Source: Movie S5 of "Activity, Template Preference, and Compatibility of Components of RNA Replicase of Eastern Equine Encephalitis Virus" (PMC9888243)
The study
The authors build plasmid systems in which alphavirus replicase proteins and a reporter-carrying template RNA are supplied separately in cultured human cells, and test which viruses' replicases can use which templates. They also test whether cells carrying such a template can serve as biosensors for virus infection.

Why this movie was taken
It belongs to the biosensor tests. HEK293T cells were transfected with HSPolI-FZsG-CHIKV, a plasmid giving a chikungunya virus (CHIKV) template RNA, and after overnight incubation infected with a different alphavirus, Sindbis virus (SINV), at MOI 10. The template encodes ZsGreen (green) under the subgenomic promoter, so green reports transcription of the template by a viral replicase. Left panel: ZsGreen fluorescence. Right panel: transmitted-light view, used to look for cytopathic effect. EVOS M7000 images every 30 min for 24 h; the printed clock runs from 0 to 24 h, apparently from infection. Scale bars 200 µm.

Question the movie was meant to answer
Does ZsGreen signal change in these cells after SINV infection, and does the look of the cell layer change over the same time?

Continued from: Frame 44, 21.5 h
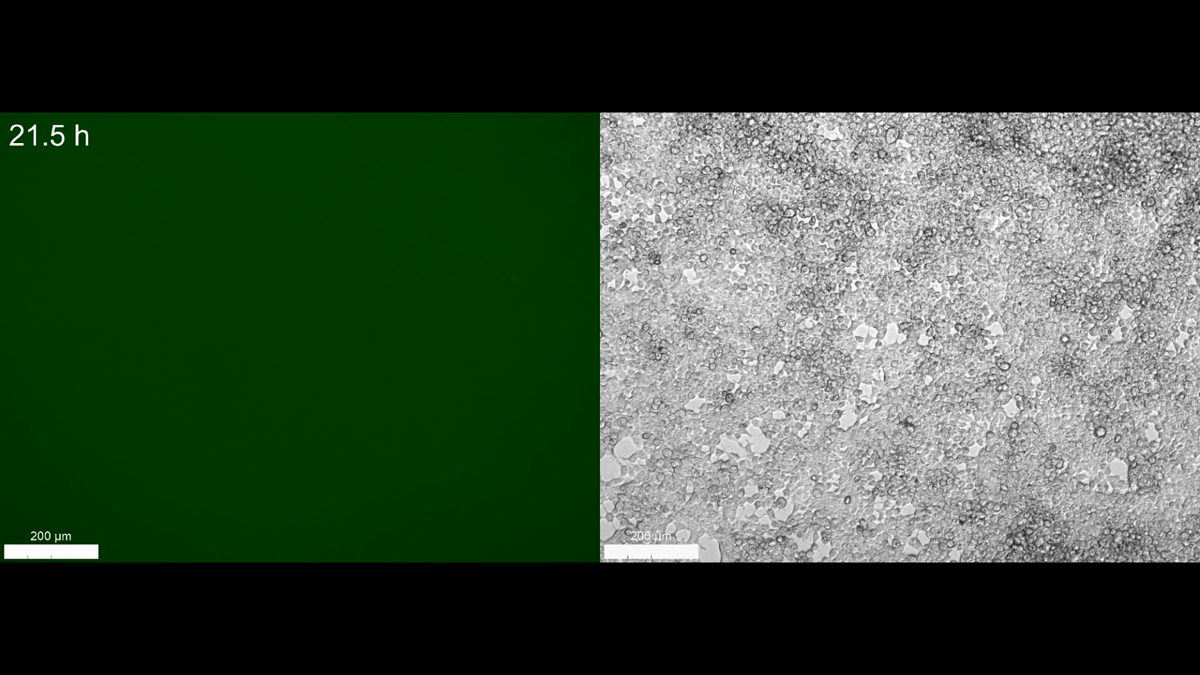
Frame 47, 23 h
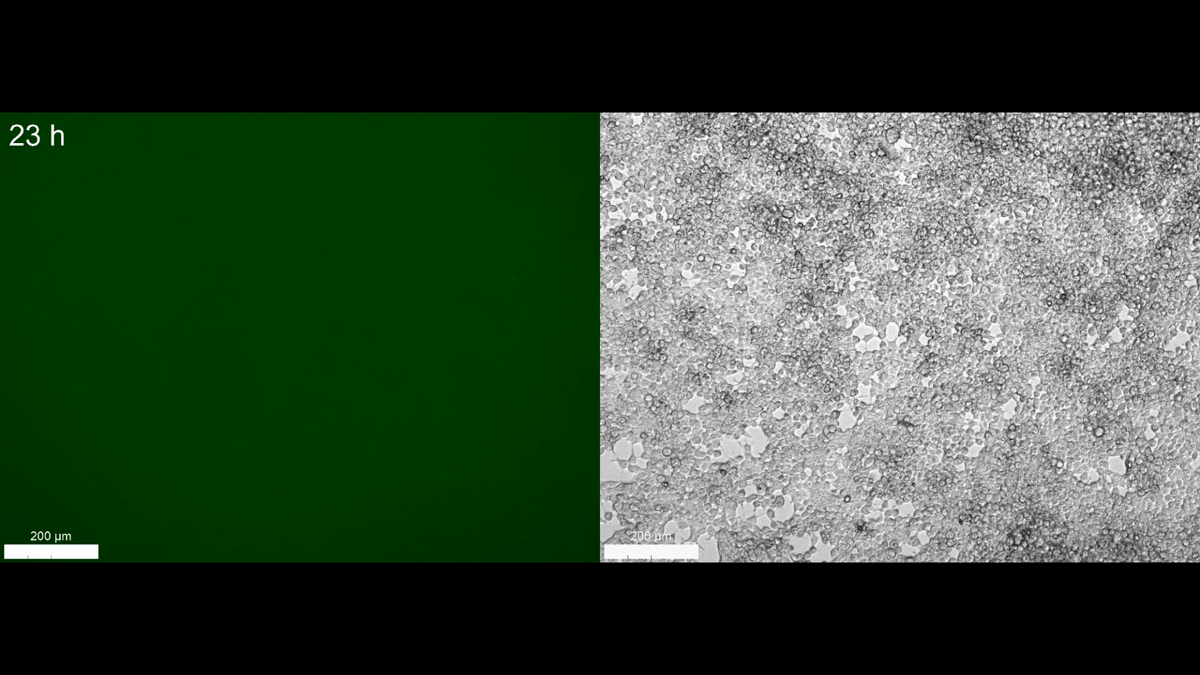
Rounding is now reaching the flatter HEK293T cells left between the patches. On the right, cells between the upper cluster and the one below it become separately outlined, mostly by 22.5 h, and a tight, dark knot of cells forms in the lower cluster by 23 h, possibly dying cells condensing or piling up. These cells shrink from their neighbours without lifting off, which fits Sindbis cytopathic effect weakening adhesion and cortical control before detachment.

Cells also keep separating along their borders: small openings widen at upper left and centre, and small openings at the right edge fuse into one larger gap. Cell-free area across the field continues to rise, so retraction now outpaces refilling, the reverse of the first hours.

ZsGreen remains silent across the population. The single faint spot dims a little rather than growing; having risen slowly until about 18 h, it could still be trace expression in one cell, or autofluorescence. Poor use of the chikungunya template by Sindbis replicase still fits best. This field has no matched-virus control of its own, but in the companion movie chikungunya virus lights about 90 cells in a field by 23 h, so the same plasmid does yield a competent template in HEK293T cells.

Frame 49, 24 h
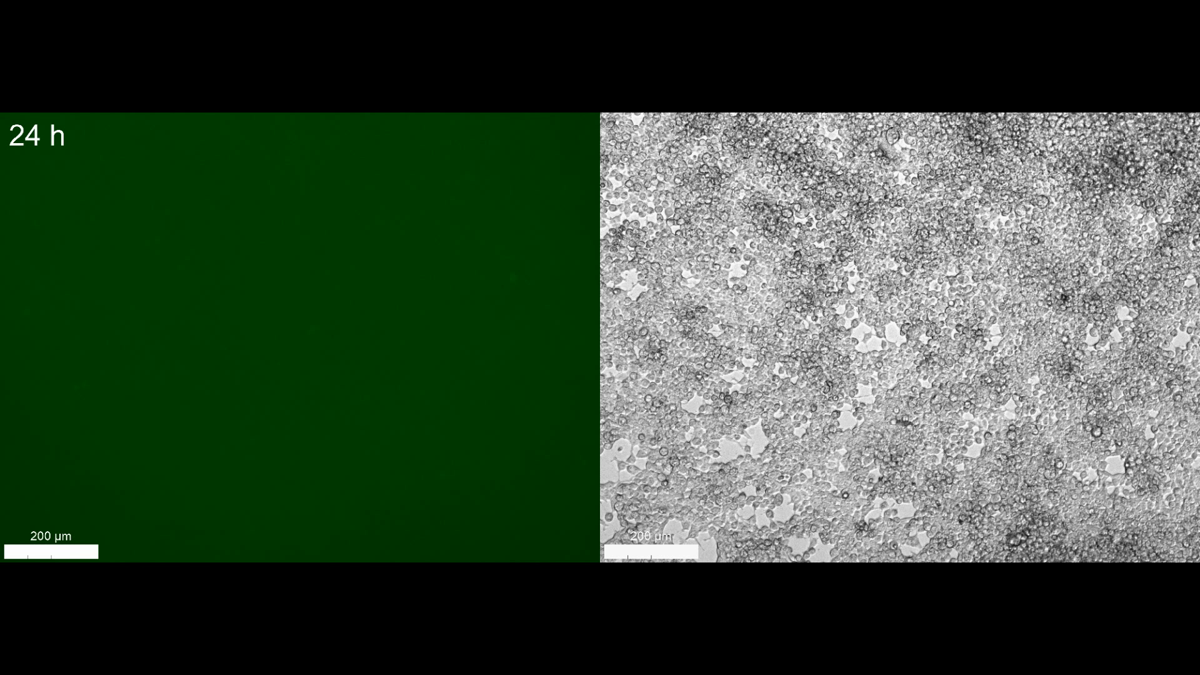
The HEK293T sheet ends the 24 h damaged but still attached, with slow recruitment of flat cells into rounding and no final collapse. On the right, more cells between the upper cluster and the dark knot become separately outlined by 24 h. The knot neither disperses nor lifts off, and gaps across the field keep almost the same total area over this last hour, so spreading and retracting have nearly stopped or now balance. This is consistent with Sindbis cytopathic effect that weakens cells without detaching most of them. Crowding in an ageing, dense culture could add to it, but the companion culture without virus keeps a mostly flat, closed sheet to 24 h, whereas the chikungunya virus infection shows similar rounding and gaps.

ZsGreen never rises across the cell population. ZsGreen is long-lived, so the one faint spot, which persists to the end, could be trace expression in a single cell, though autofluorescence or debris is as likely. Overall, cell damage progresses without a clear reporter response, while matched infection lights about 100 cells in a field. Poor use of the chikungunya template by Sindbis replicase remains the best guess, while low template supply or blocked translation in this particular culture stays possible.

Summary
HEK293T cells carry a chikungunya template RNA that needs a viral replicase to copy it and transcribe ZsGreen from its subgenomic promoter. Infecting Sindbis virus translates its genome into its own replicase, which could serve that template only if it recognises the chikungunya RNA signals. From 0 to 9 h the sheet stays flat and motile: cells spread into the large gaps, closing most of them, and rearrange locally. Patches of persistently rounded, refractile cells are suggestive at the upper right by 9–12 h, clear by 15 h, and enlarge and merge from about 17 h. Cell-free area is lowest around 15–16 h, then rises as cells pull apart, levelling off in the last hour. By 24 h rounding covers much of the sheet and most cells remain attached. This fits Sindbis cytopathic effect, probably through host shutoff, weakened adhesion and apoptosis. ZsGreen never rises across the population. The best guess is that Sindbis replicase uses the chikungunya template poorly while replicating its own RNA. In separate work, Sindbis replicase copied the chikungunya template inefficiently, made no detectable subgenomic RNA from it, and strongly preferred its own subgenomic promoter (PMC7498090).

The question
ZsGreen does not detectably change across the population: the 0, 9, 15, 21.5 and 24 h frames show the same diffuse haze, slightly dimmer late, with one faint cell-sized spot as the clearest exception. The cell layer does change, from a flat sheet at 0 and 9 h, through local rounding at 15 h, to extensive rounding and cell separation at 21.5 and 24 h. The movie answers both descriptive parts clearly, and the study's companion movies help with the cause. Chikungunya virus infection of cells with the same plasmid lights the first cells at about 6 h and about 100 in a field by 24 h, so the template can work. Those cells also round and separate, whereas cells given the reporter and chikungunya replicase without virus stay mostly flat, with the gaps closed. Rounding is therefore probably viral and silence probably reflects template incompatibility, but these are separate cultures, none is an uninfected control matched to this one, and no Sindbis-matched template shows that Sindbis replicase was active here.

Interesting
1. Rounding begins in patches, notably at the upper right, despite MOI 10. Local density, uneven virus delivery or neighbour-to-neighbour death signals could set its timing. I am confident of the pattern, but not its cause. Test with a fluorescent Sindbis reporter, controlled seeding density and a caspase inhibitor.

2. Cells refill gaps for about 15 h, then gaps widen again, about threefold or more by 24 h. Infected cells may lose protrusive activity and adhesion as short-lived host proteins run out. I am confident of the reversal and moderately sure it is viral, since the virus-free companion sheet stays closed. Test by tracking cell edges in infected, mock-infected and nsP2-mutant (shutoff-defective) virus cultures.

3. One faint, cell-sized spot appears by about 10 h, brightens slowly until about 18 h, then plateaus and dims slightly, staying over twenty times weaker than cells in the matched infection. It could be rare, low-level template use, but autofluorescence of a dying cell or debris is as likely; confidence is low. Test with strand-specific RT-qPCR for template minus strands and subgenomic RNA, plus higher-magnification imaging with untransfected infected controls.

